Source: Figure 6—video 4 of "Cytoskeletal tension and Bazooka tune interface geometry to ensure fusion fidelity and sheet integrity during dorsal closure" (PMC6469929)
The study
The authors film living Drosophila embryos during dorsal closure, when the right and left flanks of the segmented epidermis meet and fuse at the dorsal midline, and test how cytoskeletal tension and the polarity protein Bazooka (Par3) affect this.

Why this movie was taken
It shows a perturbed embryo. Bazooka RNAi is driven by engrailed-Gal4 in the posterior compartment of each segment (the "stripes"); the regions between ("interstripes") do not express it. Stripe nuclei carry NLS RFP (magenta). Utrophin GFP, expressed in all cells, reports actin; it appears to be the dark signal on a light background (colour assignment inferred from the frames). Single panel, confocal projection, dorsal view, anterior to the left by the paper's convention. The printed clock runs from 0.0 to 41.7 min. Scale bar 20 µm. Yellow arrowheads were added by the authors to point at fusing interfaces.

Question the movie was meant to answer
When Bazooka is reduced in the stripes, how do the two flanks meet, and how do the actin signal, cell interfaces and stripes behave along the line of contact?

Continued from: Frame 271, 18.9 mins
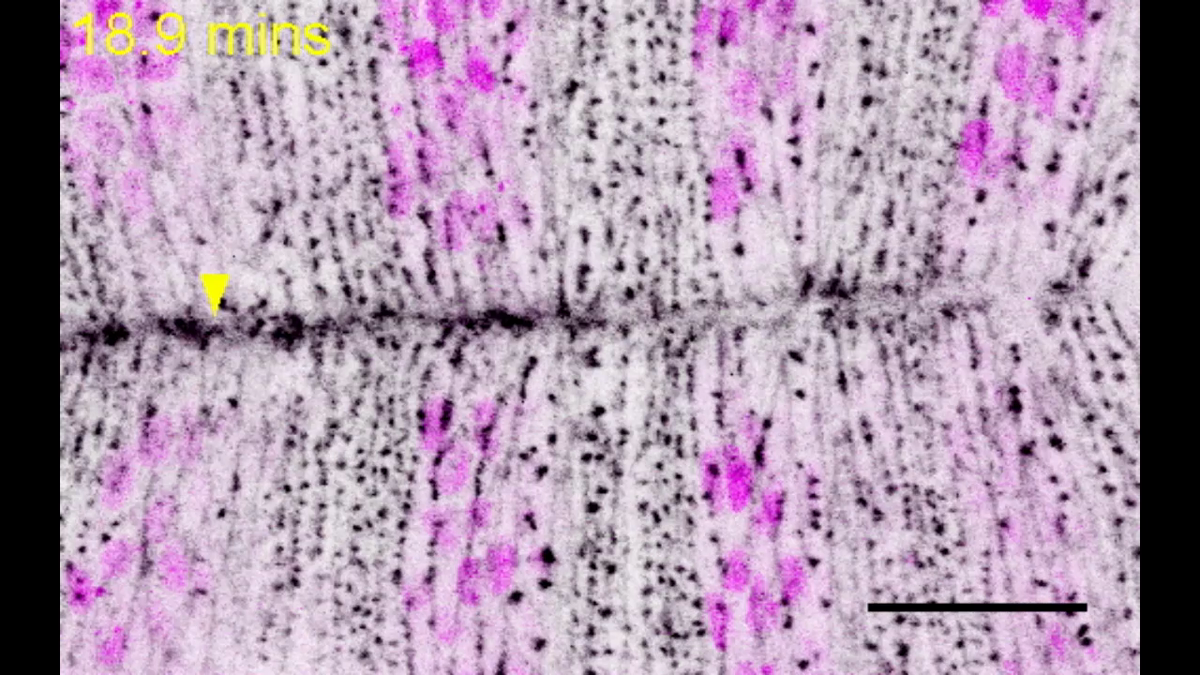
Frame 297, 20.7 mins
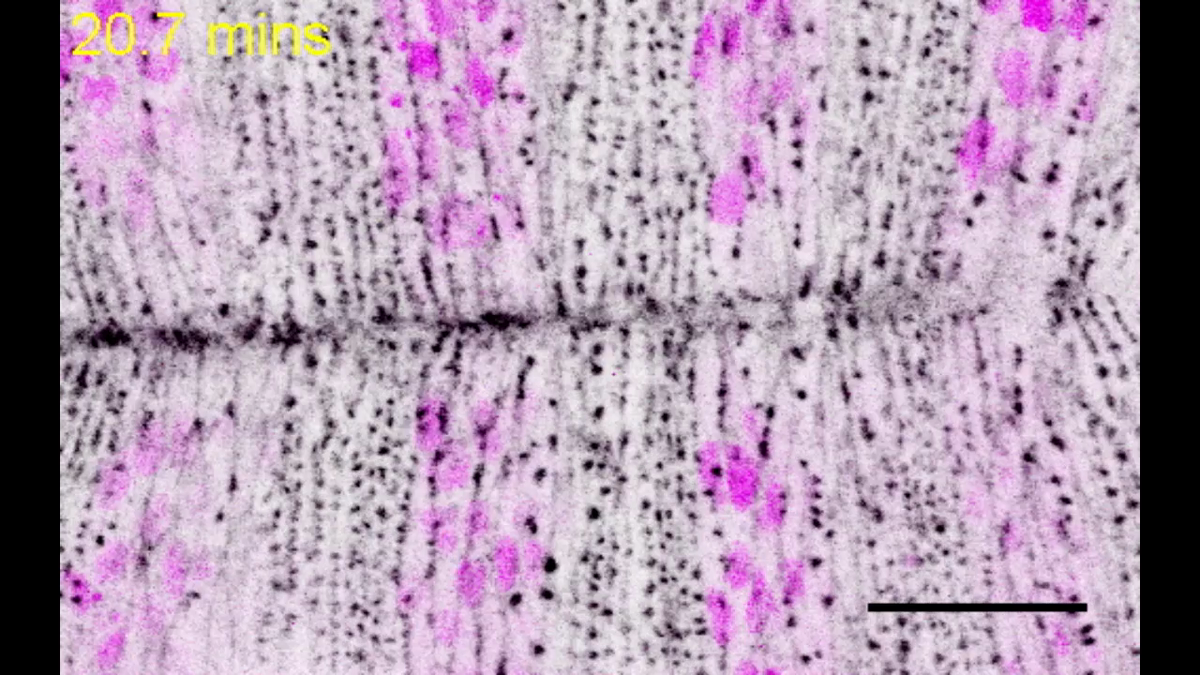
The older part of the midline keeps remodelling, while the youngest contacts are still maturing. At the rear border of the most anterior Bazooka-depleted stripe, where the authors' marker stays on one site until about 19.5 min, the Utrophin-marked clumps hold their positions but become more compact and better separated. In the interstripe just behind, the formerly continuous dark seam thins into faint strands and isolated beads. Actin is probably leaving the former leading-edge cables and being retained at discrete junctions, although loss of focus could add to the paling. The neighbouring depleted stripe keeps a dense clump, so dismantling is uneven, but this does not follow Bazooka status consistently.

Further posterior, the dense actin cluster behind the closed pocket breaks into smaller beads, some now lying across the contact, as if actin were being shared between the flanks. The closed pocket itself still carries little actin, with a small pale spot. No fine junction line shared by interlocking cells is resolved, so completed fusion is not confirmed.

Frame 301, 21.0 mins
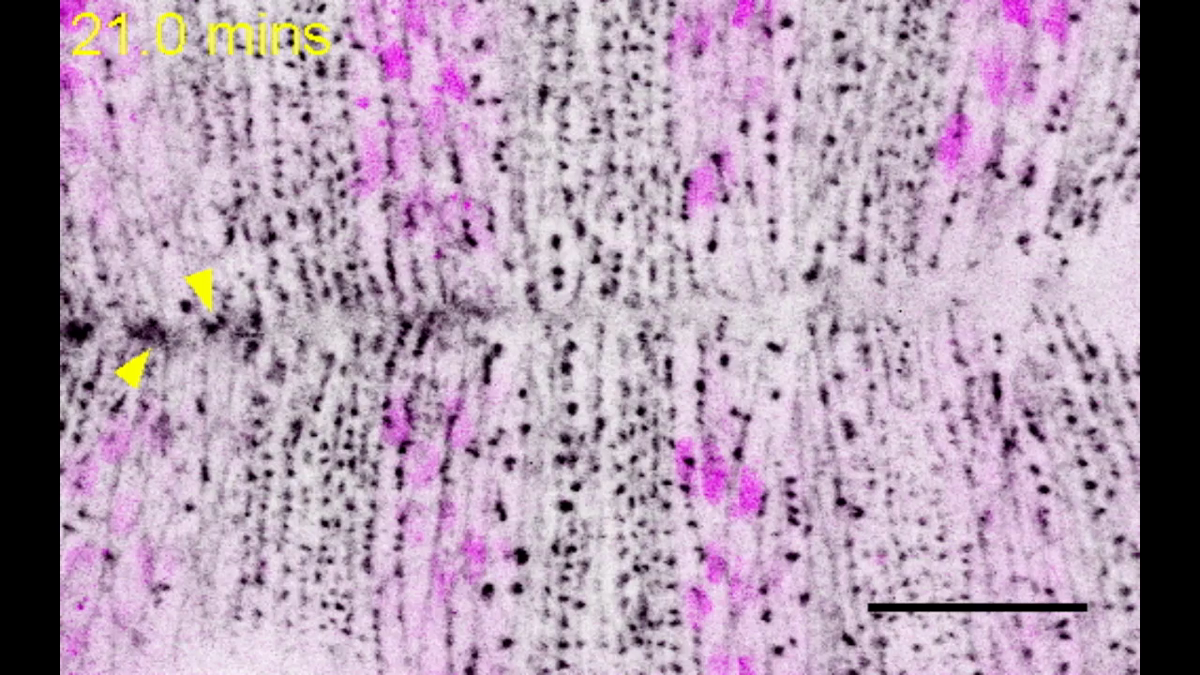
The flanks have probably not changed in this 0.3-min step. The Utrophin-marked seam pales along its whole length at once, just as the tissue shifts about 2 µm anteriorly: it loses a quarter to a half of its strength in the first two Bazooka-depleted stripes and nearly vanishes in the rear of the interstripe between them and everywhere behind the second stripe. Actin puncta in the flanks stay sharp throughout. That points to a change of imaging depth or embryo position, not cable disassembly. The posterior midline therefore probably lies at a different depth from the flanks, and its blank strip should not be read as reopening. Sudden paling is weak evidence for actin loss, so the depth caveat on my earlier interstripe reading deserves more weight.

Anteriorly, where the seam stays visible, the actin remains in compact clumps separated by paler gaps. The authors now mark two fusing sites about 6 µm apart near the rear of the most anterior depleted stripe, suggesting that fusion proceeds at several interfaces at once and that Bazooka-depleted cells take part. In the next depleted stripe, short oblique actin strokes reach the midline, probably cell borders, but no pairing across it is resolved.

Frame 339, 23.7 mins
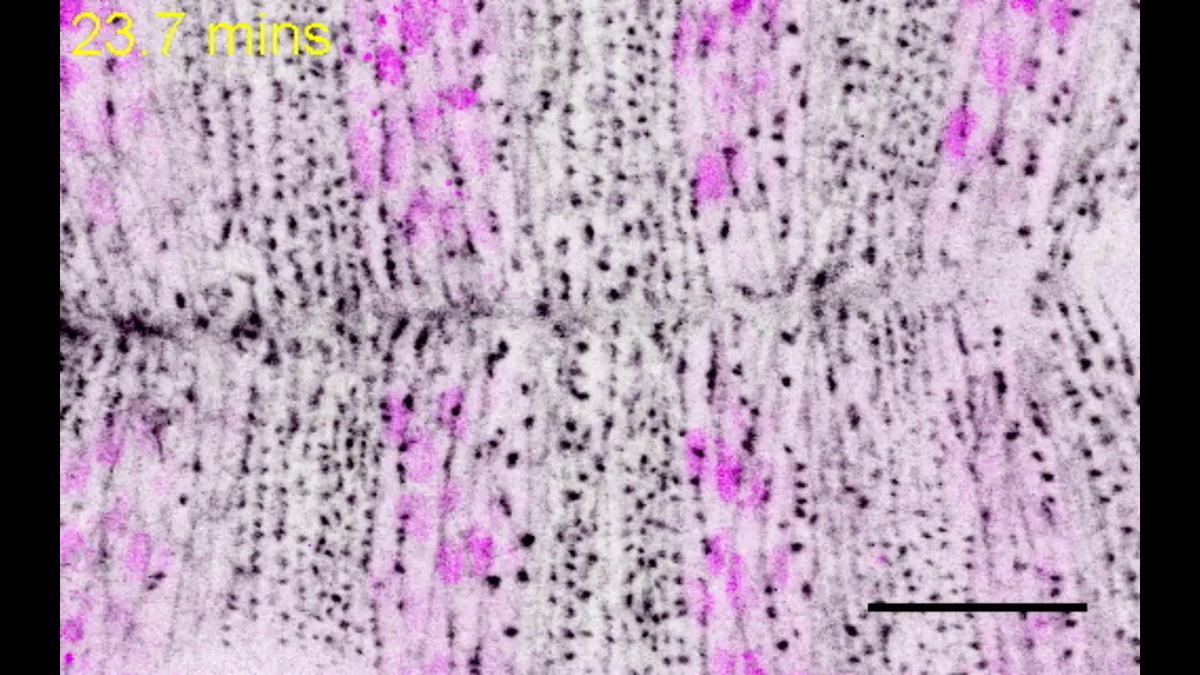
The flanks stay apposed, and the Utrophin-marked seam behind the second Bazooka-depleted stripe gradually returns from about 22 min. In the interstripe it reforms as a row of beads. Along one flank of the third depleted stripe, at the closed pocket, a thin curved actin edge strengthens and runs into the persistent dense cluster. Cells there may be rebuilding cortical actin, but the midline re-entering the imaged depth would look the same. Either way, leading-edge actin is not permanently lost. The pale strip beside this edge means full joining there is unproven, while the midline at the fourth stripe stays blank.

At the most anterior stripe, the authors' two arrowheads, at first 5-6 µm apart, switch by 21.6 min to facing each other about 2 µm apart across the seam, then disappear by 22.5 min. The actin clumps barely move, so this probably marks attention to another pair of interfaces, not a movement of the cells. The new site is no further posterior, which weakens my idea of a strict anterior-to-posterior sequence of fusion.

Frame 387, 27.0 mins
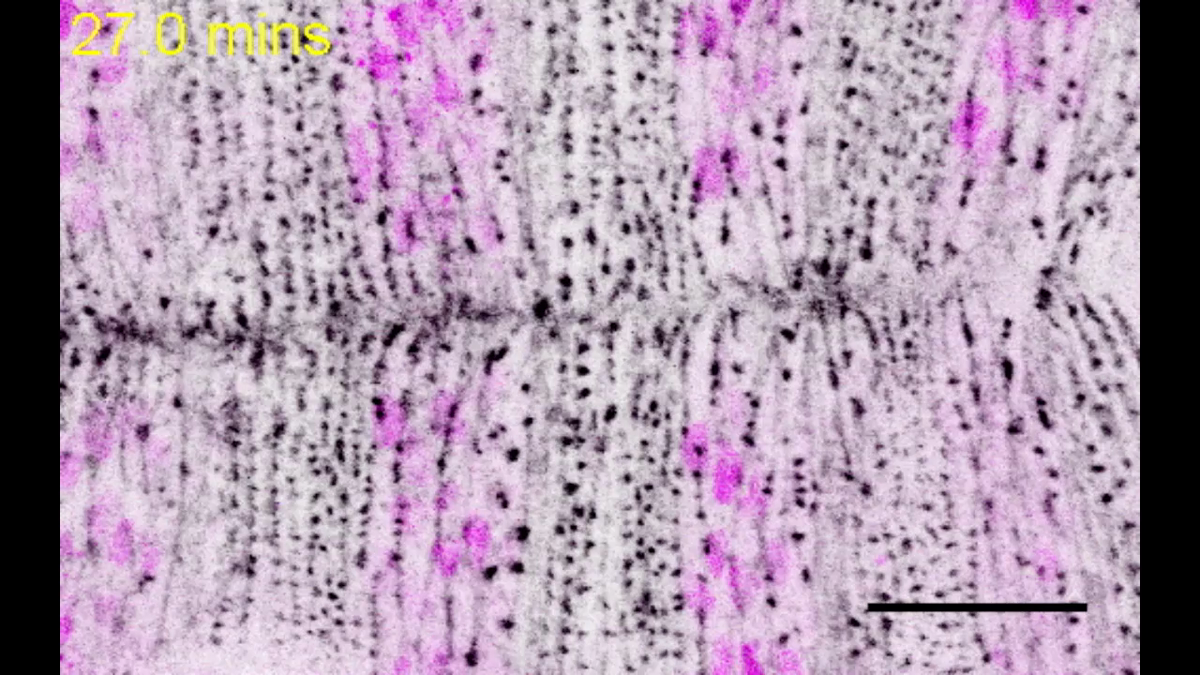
The flanks stay joined while actin along the midline is redistributed unevenly. In the interstripe behind the most anterior stripe, a compact Utrophin-marked clump loosens from about 24.6 min into several short strokes that run into the seam from both flanks. The apposed cells are probably shifting actin from former edge cables to cell borders, but the strokes do not end on a fine zigzag line, the form a finished seam takes in the authors' unperturbed embryos, so completed fusion remains unproven.

Further back, one dense actin bead forms by 24.6 min where the second stripe meets the next interstripe and then persists, perhaps marking a new junction. At the closed pocket, the third Bazooka-depleted stripe's thin edge becomes a broader, ragged band, and the cluster at its rear enlarges. This growth favours actin assembly there over the brief depth change, and local depletion does not prevent it.

The fourth stripe's midline stays pale: haze reaches toward it around 25 min but fades, so it shows no sustained seam recovery.

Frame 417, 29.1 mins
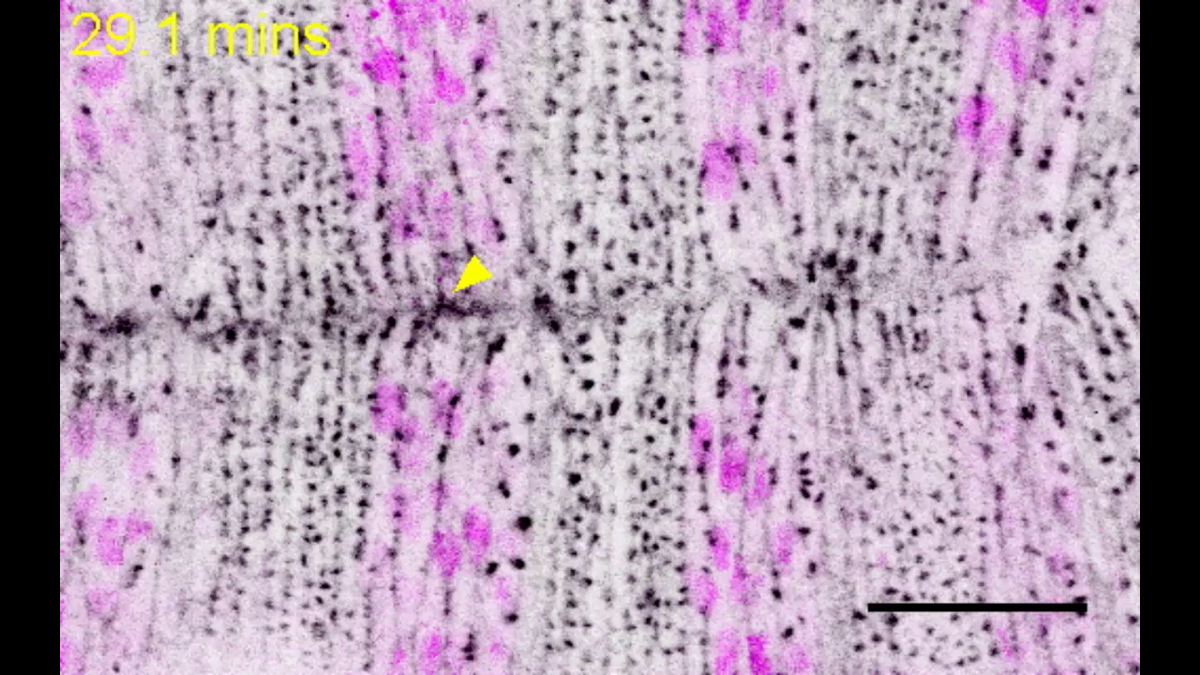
The authors now mark a fusing interface in the second Bazooka-depleted stripe, from 27.9 min and staying on it. This site lay at the canthus at the start of the movie, so its flanks met some 26-28 min earlier: remodelling lags far behind apposition. This restores a broad anterior-to-posterior trend in the marked sites, even if the order within a stripe is not strict. At the site, Utrophin-marked strokes from the two flanks gather into a denser knot on the midline, probably actin concentrating where cell borders are pairing. In the authors' control embryo, by contrast, older seams lose most of their actin within about 14 min. Depleted cells therefore seem to hold cable actin at the contact unusually long, though one embryo of each kind cannot prove it.

In the interstripe anterior to it, strokes shorten and the ragged seam narrows toward a thinner line, while a pale gap opens beside the persistent clump of the first stripe. The cells are probably clearing cable actin unevenly and keeping it at junctions.

At the third stripe, the actin band is patchier, and the cluster at its rear shrinks until about 28 min before recovering by 29.1 min. The fourth stripe's midline remains pale.

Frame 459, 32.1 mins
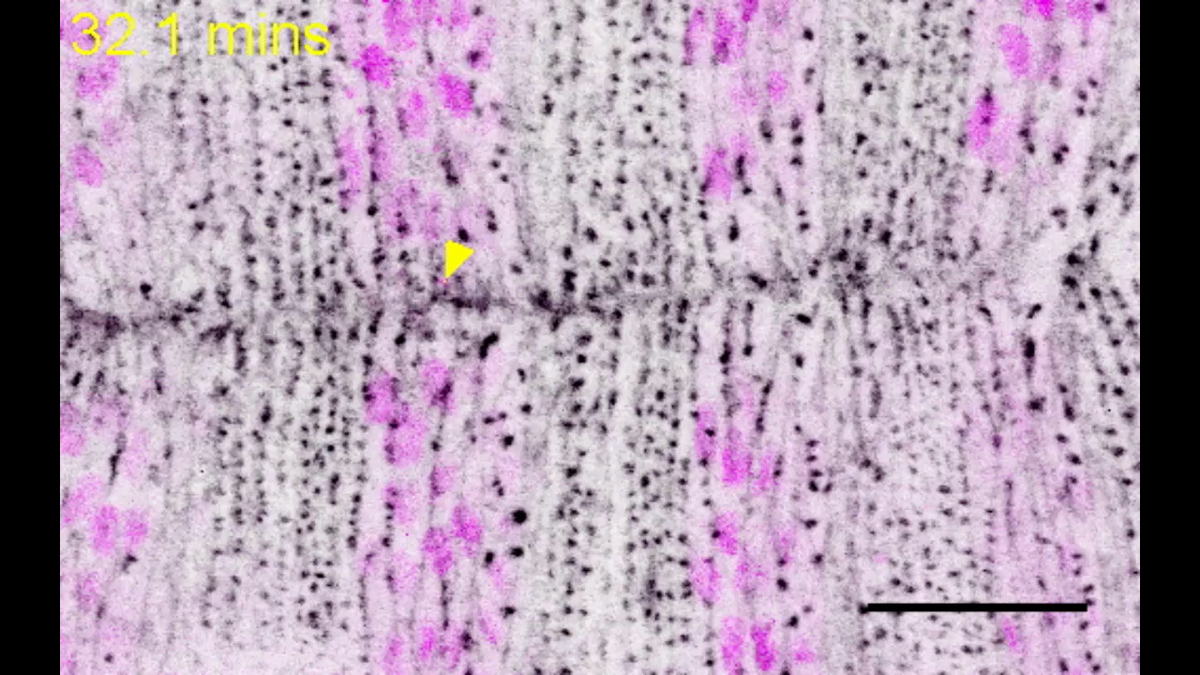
The flanks stay joined while actin along the midline shifts and partly fades. The dense Utrophin-marked cluster at the rear of the third Bazooka-depleted stripe peaks near 30 min, then loosens by about half over 1.5 minutes into separate beads within a diffuse haze, and is already compacting again by 32.1 min. Actin puncta in the flanks blur slightly over the same minutes, so much of this loosening may be defocus; if real, the cluster's actin is turning over while the accumulation itself persists.

At the authors' marked site in the second stripe, the knot flattens into a thinner line along the seam. A line along the midline is where the shared junction between the flanks should form, but this one is smooth, without the zigzag of interlocked cells, so the contact may still be an end-on one. The interstripe seam just anterior also thins further, continuing the uneven clearing of cable actin.

Behind the fourth stripe, the pale midline narrows to an oblique slit while actin gathers into a new clump beside it. These flanks may be drawing together or returning to the imaged depth; joining there remains unproven.

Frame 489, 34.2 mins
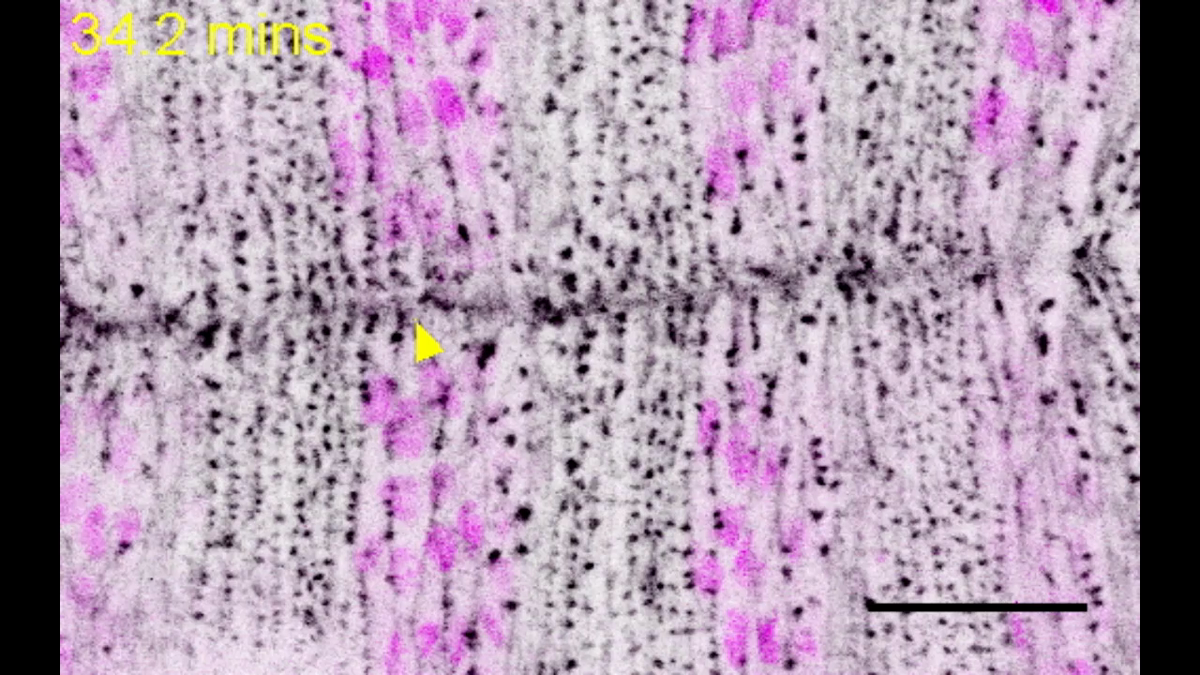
The older seam stays thin and uneven, while the posterior seam builds up. In the interstripe behind the first stripe, the Utrophin-marked line is faint toward the rear but not gone, and columns of actin puncta reach almost to the midline from both flanks. Many of these puncta are probably dorsal hair precursors, actin-rich apical structures that arise across the epidermis as sealing begins (PMC7665897), so their near alignment is weak evidence that cell borders are pairing.

In the second Bazooka-depleted stripe, the authors mark two sites about 6 µm apart from 32.7 min, then by 34.2 min a single one between them, pointed at from the opposite flank. They may be tracking interfaces that are still remodelling, and the actin line along the seam persists beside them.

Further back, the seam darkens through the third stripe and, from about 33 min, extends across the last interstripe to the front of the fourth. The beads at the rear of the third stripe are compact and dense again. Sharper focus may contribute. A pale slit remains at the fourth stripe, where joining is unproven.

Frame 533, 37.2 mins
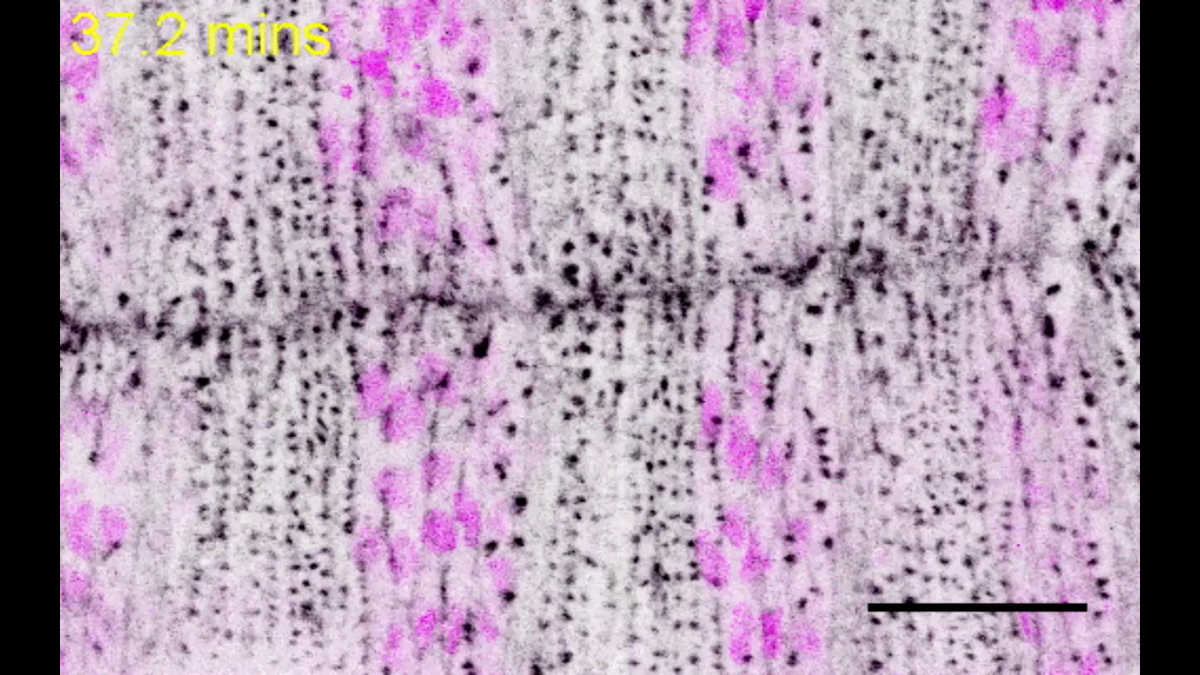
The joined flanks are still reshaping actin at the midline, but little of it goes steadily in one direction. In the interstripe behind the first stripe, the Utrophin-marked seam pales until about 36 min, leaving rows of separate puncta from each flank, then a thin line reappears by 37.2 min. Actin may be turning over there, or the midline may be moving slightly in depth. The thinner line fits a narrower contact, but it does not zigzag as the junction between interlocked cells does in the authors' unperturbed embryos.

Beside the persistent clump, beads become clearer around a small pale centre, perhaps cortical actin outlining a small apical surface or unresolved gap.

In the second, Bazooka-depleted stripe, the authors mark two sites from opposite flanks at 34.5-34.8 min, then none by 35.1 min. They drop markers in the same way in their control movie, so this does not show that remodelling has finished; a smooth actin line, by 36.6 min bowed toward one flank, still lies on the seam. The third stripe's seam sharpens into an oblique strand, while the fourth keeps its pale slit.

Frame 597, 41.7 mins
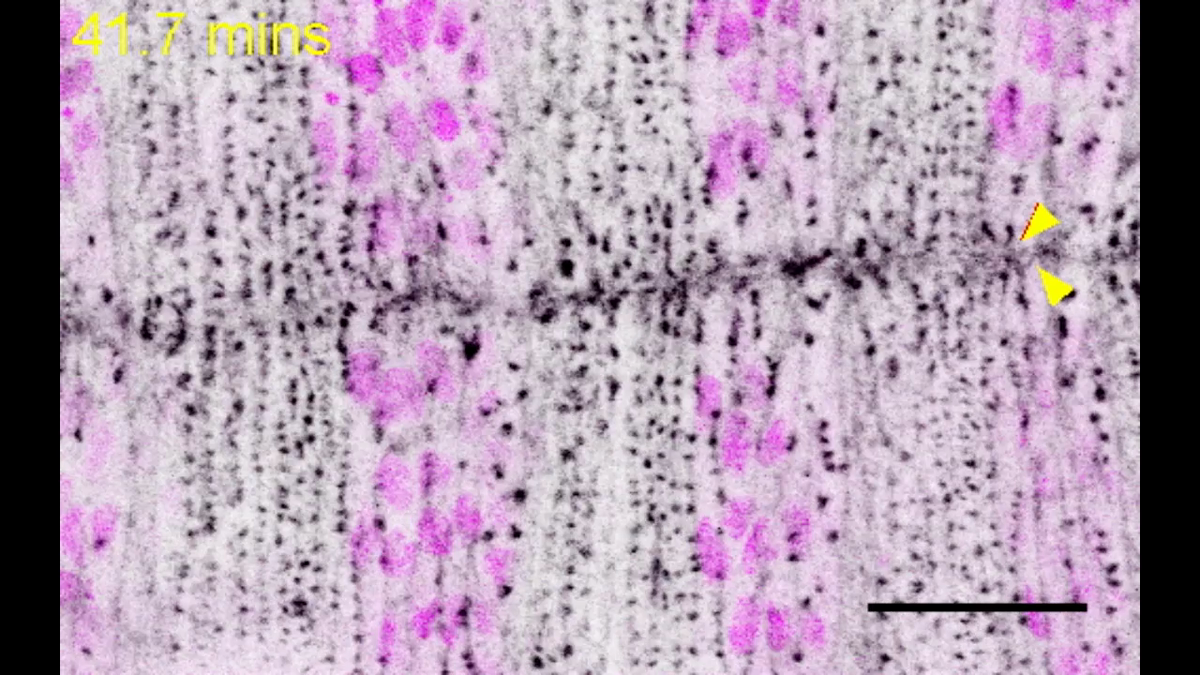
The flanks now appear to be in contact at the fourth Bazooka-depleted stripe, the last part of the midline where joining was in doubt. The pale slit there gives way by about 38-39 min to a band of Utrophin haze with faint strokes reaching in from both flanks. The authors mark its front border from 39.9 min, then point at the site from both sides from 40.5 min. This fits the broad anterior-to-posterior order of marked sites and suggests that depleted cells can begin remodelling here too, late in closure, although completed fusion is not shown.

Elsewhere, seam actin has not gone. A smooth line still bows across the second stripe, and the next interstripe and the third stripe keep a dark seam. In the authors' control embryo older seams are nearly clear about 14-20 min after being this dense, so clearance looks slow here. Only in the rear of the interstripe behind the first stripe is little seam left; the columns of puncta approaching it are probably dorsal hair precursors, so their alignment cannot prove fusion.

Beside them, the persistent clump opens into a beaded ring about 4 µm across, probably cortical actin around a small apical surface, or around an unresolved defect.

